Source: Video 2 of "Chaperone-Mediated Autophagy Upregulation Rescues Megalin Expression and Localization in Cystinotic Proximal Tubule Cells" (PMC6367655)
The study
The authors use CRISPR-Cas9 to knock out CTNS, the gene for the lysosomal cystine transporter cystinosin, in the human proximal tubule cell line HK-2. This makes a cell model of the lysosomal storage disease cystinosis, in which they examine vesicle trafficking and chaperone-mediated autophagy.

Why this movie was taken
It is one of a set of three, showing wild-type cells, CTNS-knockout cells, and knockout cells treated with the chaperone-mediated autophagy activator QX77. This one is the knockout without QX77. Cells were transfected with GFP-Rab11, a reporter for recycling endosome trafficking, and imaged live 48 h later by pseudo-TIRF microscopy, which favours fluorescence close to the coverslip. Single panel, greyscale: brighter means more GFP-Rab11. 61 frames over 60 s (about one per second), 200 ms exposure, elapsed time printed at top left. No scale bar is visible in the first and last frames.

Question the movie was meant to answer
How are GFP-Rab11-positive vesicles distributed in a cell lacking cystinosin, and how, if at all, do they move over one minute?

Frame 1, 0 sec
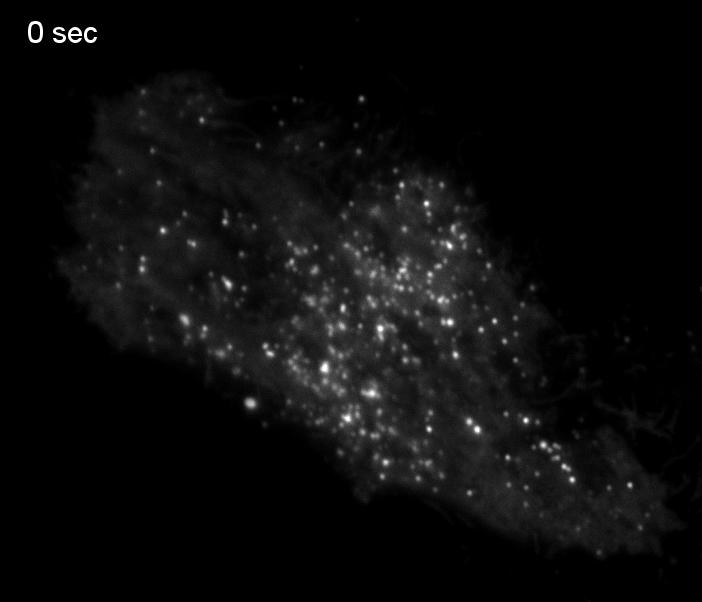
This proximal tubule cell carries part of its membrane-recycling system as many separate GFP-Rab11 endosomes, densely gathered through the middle of the cell and sparse in the broad lamella at one end. Rab11 is a small GTPase. In its GTP-bound form it sits on recycling endosomes and recruits effectors that link them to motors such as myosin V and dynein, and to tethering machinery at the plasma membrane. In the proximal tubule, this route is known to return megalin and cubilin to the surface for protein reabsorption.

Cystinosin loss traps cystine in lysosomes. Work in other cystinotic cells also links it to mislocalised LAMP2A, the chaperone-mediated autophagy receptor, whose delivery to lysosomes depends on Rab11. The movie therefore tests whether Rab11 carriers still travel normally.

Most carriers here are small spots, near the resolution limit, with some larger, brighter bodies that may be clustered vesicles or enlarged endosomes. The faint haze filling the cell probably includes cytosolic Rab11, possibly raised by overexpression. Because pseudo-TIRF favours the cell's underside, deeper endosomes, including any perinuclear pool, may be under-represented. The fine processes at the margins suggest filopodia or retraction fibres of an adherent cell. One frame cannot show whether the carriers move, or whether this distribution differs from wild type.

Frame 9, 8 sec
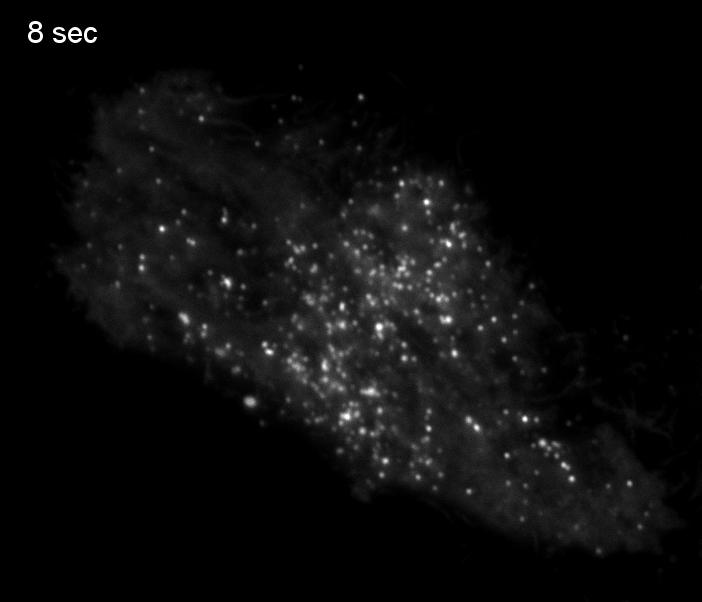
Most GFP-Rab11 endosomes in this knockout cell stay put over these eight seconds. Pairs, clusters and the short row of carriers toward the narrow end keep their spacing, and the slight shift shared by the whole field is drift rather than transport. Microtubule motors are known to move recycling carriers at roughly 0.7 to 1 micrometre per second (PMC2533098), so long runs should show at this frame rate; I can follow no clear one, though the crowded middle could hide short ones. The carriers are probably tethered, perhaps held in cortical actin by myosin V or docked under the membrane.

The cell still seems to deliver membrane. In the lamella, near its margin, a faint carrier appears at 4 sec, sits for about two seconds, then bursts at 6 sec into a broad halo that spreads and fades by 8 sec. The local signal rises as the spot is lost, which simple sinking would not produce, so the carrier probably fused with the plasma membrane and its GFP-Rab11 spread outward.

In the crowded middle, one of the brightest bodies drops abruptly between 3 and 4 sec and breaks into dimmer spots, but a bright elongated body has re-formed there by 8 sec. Its vesicles probably came apart or changed depth and then partly regrouped.

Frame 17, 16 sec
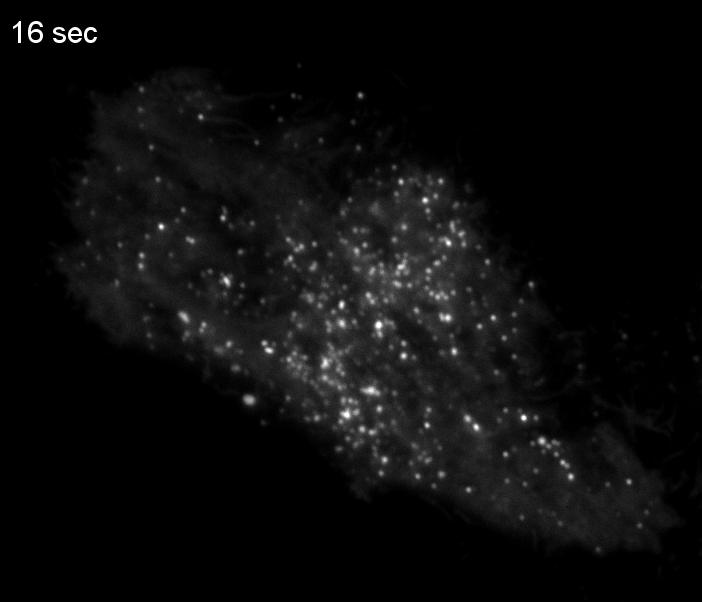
The knockout cell still holds most of its GFP-Rab11 endosomes in place, so the stillness now spans 16 seconds. The row of carriers toward the narrow end keeps its arrangement, and again I can follow no clear long run.

What movement I can see is local. In the crowded middle, the body that fell apart and regrouped earlier stays bright but changes shape: it is compact at 11 sec, elongated by 12 sec and more irregular by 16 sec, while its neighbours barely shift. Small vesicles are probably jostling within a confined group, though changes in depth or overlap between unresolved spots could look the same. This fits carriers held on short tethers or in an actin mesh better than free diffusion, which should scatter small vesicles over this time.

A second release-like event begins as the interval ends. Near the long edge, between the lamella and the crowded middle, one of two touching carriers is steady through 15 sec; at 16 sec a broad halo opens around it and the signal in its surroundings rises. The carrier has probably begun to fuse with the plasma membrane, because sinking would blur or dim it without adding light nearby.

Imaging near the coverslip favours docked carriers, so a faster pool deeper in the cell could be missed.

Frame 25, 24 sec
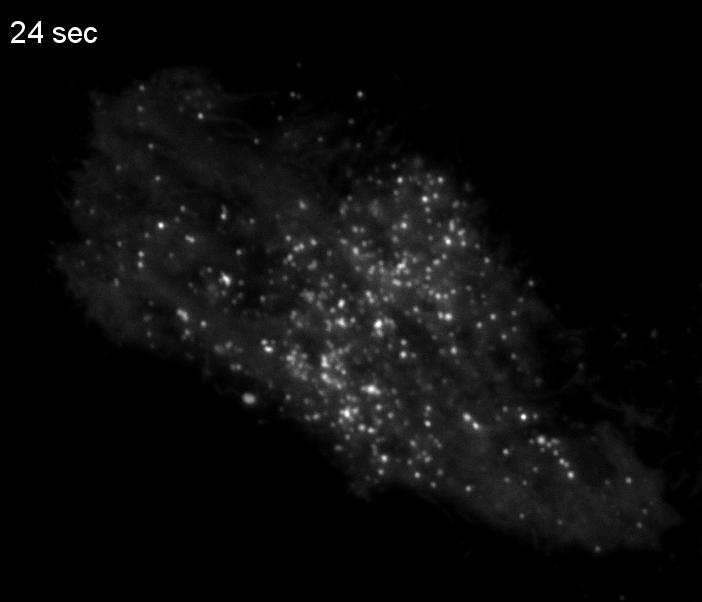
The knockout cell still keeps most of its GFP-Rab11 endosomes anchored, and the row toward the narrow end and most pairs keep their arrangement. These carriers behave as though tethered or docked. One faint carrier appears to be an exception: it leaves a short row in the middle of the cell at about 18 sec and creeps a few spot-widths toward the upper part of the crowded region by 24 sec. That slow, steady progress suggests actin-based movement more than a fast microtubule run, but the carrier is dim.

In the crowded middle, near the long edge, a cluster dominated by one bright body opens into a short chain of spots by about 20 sec and stays open through 24 sec. Its vesicles have probably separated by a short distance, perhaps pulled by actin-based motors, though a tubular endosome stretching or a vesicle arriving from deeper could look the same.

Membrane release probably continues at the same edge. The carrier whose halo opened at 16 sec dims away by about 19 sec beside its unchanged partner. Farther toward the narrow end, a carrier steady through 20 sec is replaced at 21 sec by a wider haze that is largely gone a second later. Light lost from its centre appears around it while the total hardly changes in that first second, so it probably fused with the plasma membrane, although rapid defocus is harder to exclude here because the total did not rise.

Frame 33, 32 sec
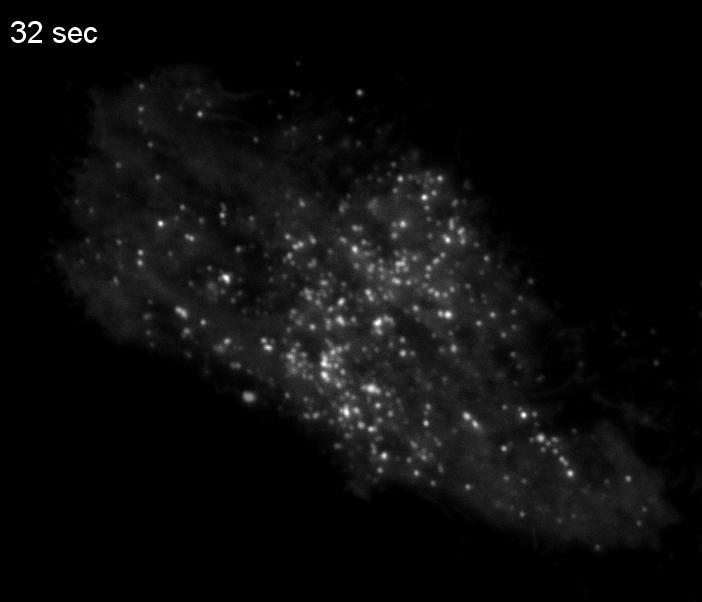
The knockout cell still holds most of its GFP-Rab11 endosomes in place, so the stillness now spans 32 seconds, just over half the movie. The row toward the narrow end and most pairs keep their spacing. Persistence this long strengthens the case for tethering or docking over carriers caught in a brief pause.

The lamella shows the interval's clearest event. A single carrier there is steady through 28 sec, then at 29 sec turns into a broad halo that adds light to its surroundings, and it is gone by 30 sec. A brief rise with outward spread is what fusion with the plasma membrane should look like near the coverslip; sinking should not raise the local signal. A stationary carrier can therefore be docked and ready to fuse rather than stuck.

The cluster that opened near the long edge stays an open chain, so its vesicles have not collapsed back together. Just beyond it, a bright carrier appears within about two seconds at 31 to 32 sec, probably rising toward the coverslip.

A very dim carrier in the narrow part of the cell seems to shift along a fairly straight path between 27 and 32 sec, covering about a sixteenth of the cell's length. It may be a rare microtubule run, but it is close to the noise.

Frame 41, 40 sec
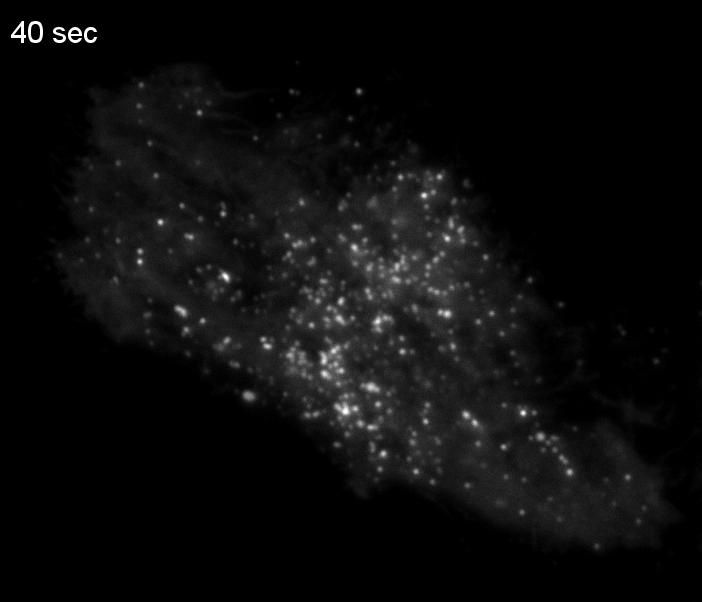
The knockout cell still anchors most GFP-Rab11 endosomes at 40 seconds. The row toward the narrow end and the pairs along the long edges keep their spacing, and I can follow no clear long run.

Turnover is evident within the crowded region. Toward the edge opposite the open chain, one bright carrier holds through 35 sec, dims modestly at 36 sec, then loses half its peak brightness between 38 and 39 sec and leaves a broad haze that lingers to 40 sec. Its neighbours keep their brightness, so bleaching alone is unlikely. The haze is compatible with GFP-Rab11 spreading after fusion, but the local total falls instead of rising and the haze does not disperse quickly, so a large endosome moving deeper and out of focus fits at least as well.

The open chain itself becomes a looser group of separate spots, and a smaller cluster near the same edge, toward the narrow end, also spreads out. Both changes cover short distances, suggesting that vesicles shift on loose tethers or within actin while the population stays in place. Stationary carriers are therefore not completely inert, but this movement redistributes little membrane across the cell.

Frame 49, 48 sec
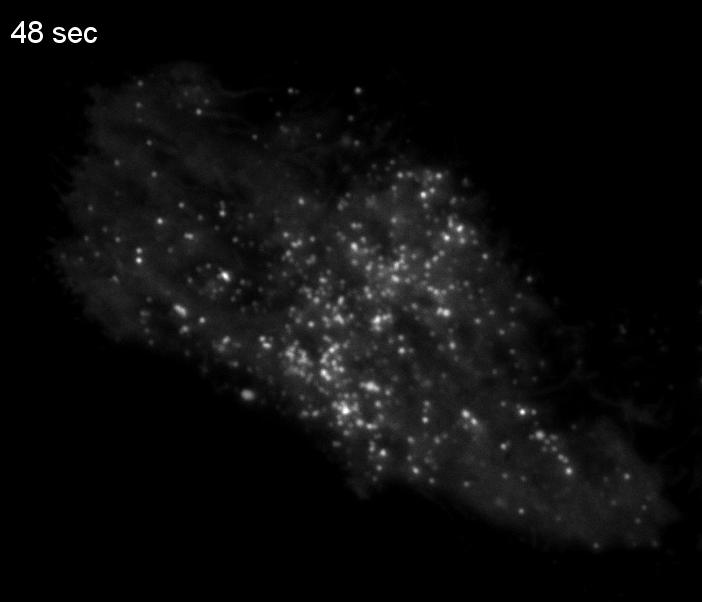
The knockout cell keeps its GFP-Rab11 endosomes anchored through 48 seconds: the row toward the narrow end, the pairs and most single carriers hold their spacing, and I still see no clear long run.

At the outer margin of the lamella, a small carrier that had been steady bursts at 47 sec into a patch several times wider than the spot, and by 48 sec only a faint trace remains. The local signal rises by about a third during the burst, so the carrier probably fused with the plasma membrane and released its GFP-Rab11 into the surrounding membrane or cytosol. Recycling membrane is probably being delivered at the cell's edge even though the carriers hardly travel.

The loose group of carriers near the long edge continues to rearrange without dispersing. Its spots settle into an open, curved arc by 48 sec, while the neighbouring cluster barely shifts. The arc could mean that the vesicles share a support, such as the rim of a larger, unlabelled organelle or a curved actin bundle, but neither is visible and chance spacing is possible.

Near the opposite edge, one carrier in a small group becomes brighter from about 44 sec and stays so. It probably moved closer to the coverslip or merged with a neighbour.

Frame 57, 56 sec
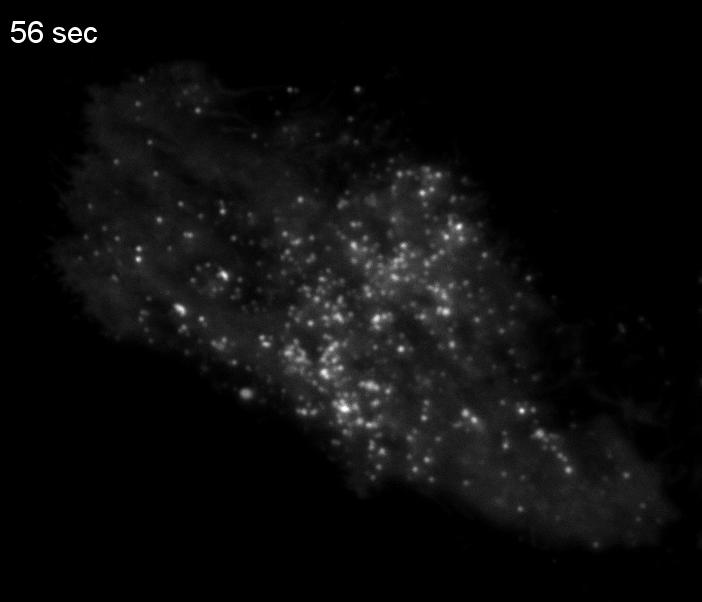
The knockout cell still holds its GFP-Rab11 endosomes in place. With 56 of 60 seconds covered, the row toward the narrow end and most pairs keep their arrangement, and I can follow no clear long run. The population near the coverslip therefore behaves mainly as a tethered or docked pool, with only short-range rearrangement.

The most abrupt rearrangement is in a curved group toward the edge opposite the arc. A short bulge pushes out from it at about 49 to 51 sec and withdraws by 53 sec; at 56 sec a bright, elongated body juts from the same place. The endosome group is probably extending a tubule or pulling a vesicle free, perhaps by a brief motor tug, although a carrier rising toward the coverslip could also appear suddenly. Another carrier in the same half of the cell doubles in brightness within a second at 51 sec and stays bright, which fits arrival near the membrane.

The curved arc of carriers near the long edge remains recognisable while its spots shift slightly. Its persistence modestly favours a shared support over chance spacing, though none is visible. Just beside it, an elongated bright body dims gradually and looks more like separate spots by 56 sec. Its vesicles have probably loosened or moved deeper; the gradual loss gives no sign of abrupt fusion.

Whether this restraint reflects cystinosin loss still requires the wild-type comparison.

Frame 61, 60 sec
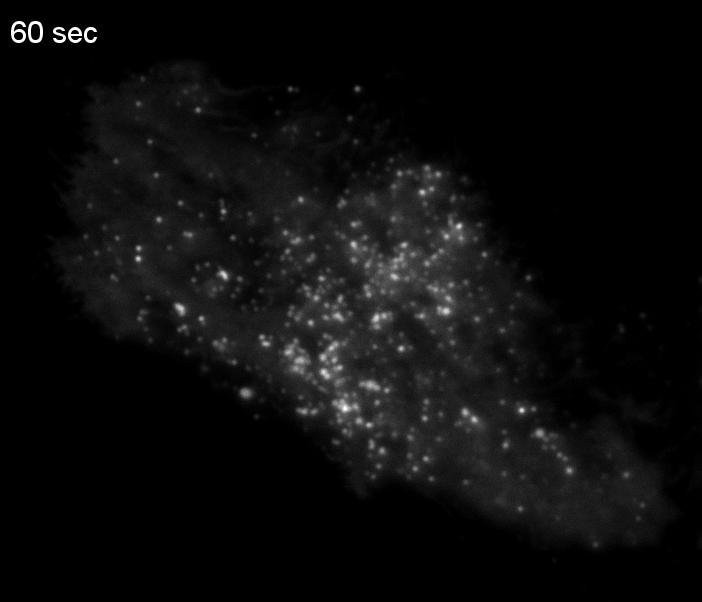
The knockout cell ends the minute with its GFP-Rab11 endosomes largely where they began: dense through the middle, sparse in the broad lamella, with the row toward the narrow end intact and no clear long run that I could follow. The carriers near the coverslip therefore appear mostly tethered or docked, and their remaining activity is local.

In the curved arc near the long edge, the dominant carrier loses prominence while its neighbours become more evenly bright. The adjacent cluster gains brighter spots over the last two seconds or so. Vesicles are probably shifting in depth or spacing within each group, though their closeness does not show that they exchange membrane. A single carrier farther toward the opposite edge fades to a faint trace without a visible flash, so sinking or fusion both remain possible.

This confinement is consistent with impaired Rab11 trafficking, but only comparison with wild-type and QX77-treated cells can link it to cystinosin loss or test rescue.

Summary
Rab11 marks recycling endosomes, which are known to return cargo such as megalin and cubilin to the proximal tubule cell surface, using motors and membrane tethers. In this CTNS-knockout cell, GFP-Rab11 carriers near the coverslip are crowded through the middle and sparse in the broad lamella at 0 sec, and that layout lasts to 60 sec. Most carriers keep their spacing while the whole field drifts, and long runs are rare at best: one very dim carrier may travel between 27 and 32 sec. The rest are probably tethered or docked, perhaps in cortical actin.

Stationary does not mean inert. At 6, 16, 21, 29 and 47 sec, single carriers open into a broad, short-lived halo as they disappear or begin to. In all but the 21 sec case the local signal rises first, so these are probably fusions with the plasma membrane. Elsewhere, clusters rearrange over short distances. One bright body breaks up at 4 sec and re-forms by 8 sec; it opens into a chain by about 20 sec and forms a curved arc by 48 sec. Toward the opposite edge, a bright body juts from a curved group at 56 sec.

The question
The movie answers it for this cell. The knockout cell holds many separate Rab11 carriers, dense centrally and sparse in the lamella, and they hardly move: about 84% of the brighter carriers present at 0 sec can be followed for the whole minute. The row toward the narrow end keeps its order throughout.

The companion movies make this stillness stand out. In the wild-type movie only about a third of the brighter carriers can be followed for the minute, and in the QX77-treated knockout about an eighth, because they move and the pattern keeps changing. That fits reduced Rab11 motility without cystinosin and recovery with QX77. Each condition is one movie, however, and cell shape, depth and expression differ, so it does not prove the cause. Crowding also breaks tracks, and transport faster than one frame per second, or deeper in the cell, could be missed.

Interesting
Fusion appears to continue while lateral transport is scarce. Three of the five halos lie in the lamella, where they are easiest to see, so their placement may be a detection bias. I am fairly confident of those at 6, 29 and 47 sec, less so of those at 16 and 21 sec. In HeLa cells, transferrin receptor carriers fuse about 16 times per cell per minute (PMC4571095), but that marker and cell differ. A pH-sensitive megalin or transferrin receptor reporter would test whether docking and fusion survive cystinosin loss when long-range delivery does not.

Carriers form curved groups: the arc at 48 sec, and a loose ring around a faint patch in the lamella, easiest to see at 32–60 sec. They may surround an enlarged lysosome or another organelle. Confidence is low, since chance spacing is possible. Co-imaging LAMP1, LAMP2A and actin would test this.

The row toward the narrow end lasts all minute. Its carriers may share a cytoskeletal track without travelling along it. I am sure of the persistence, but unsure of the track. Labelled actin and microtubules, with brief latrunculin or nocodazole treatment, could identify what holds them.

Faint spots beyond the narrow half, among fine processes, differ in position between 0, 16, 32, 48 and 60 sec, unlike most carriers inside the cell. They could be carriers in thin processes, a neighbouring cell's endosomes or released vesicles. Confidence is low, because they are dim. A membrane dye and faster imaging would show whether they lie inside a process.

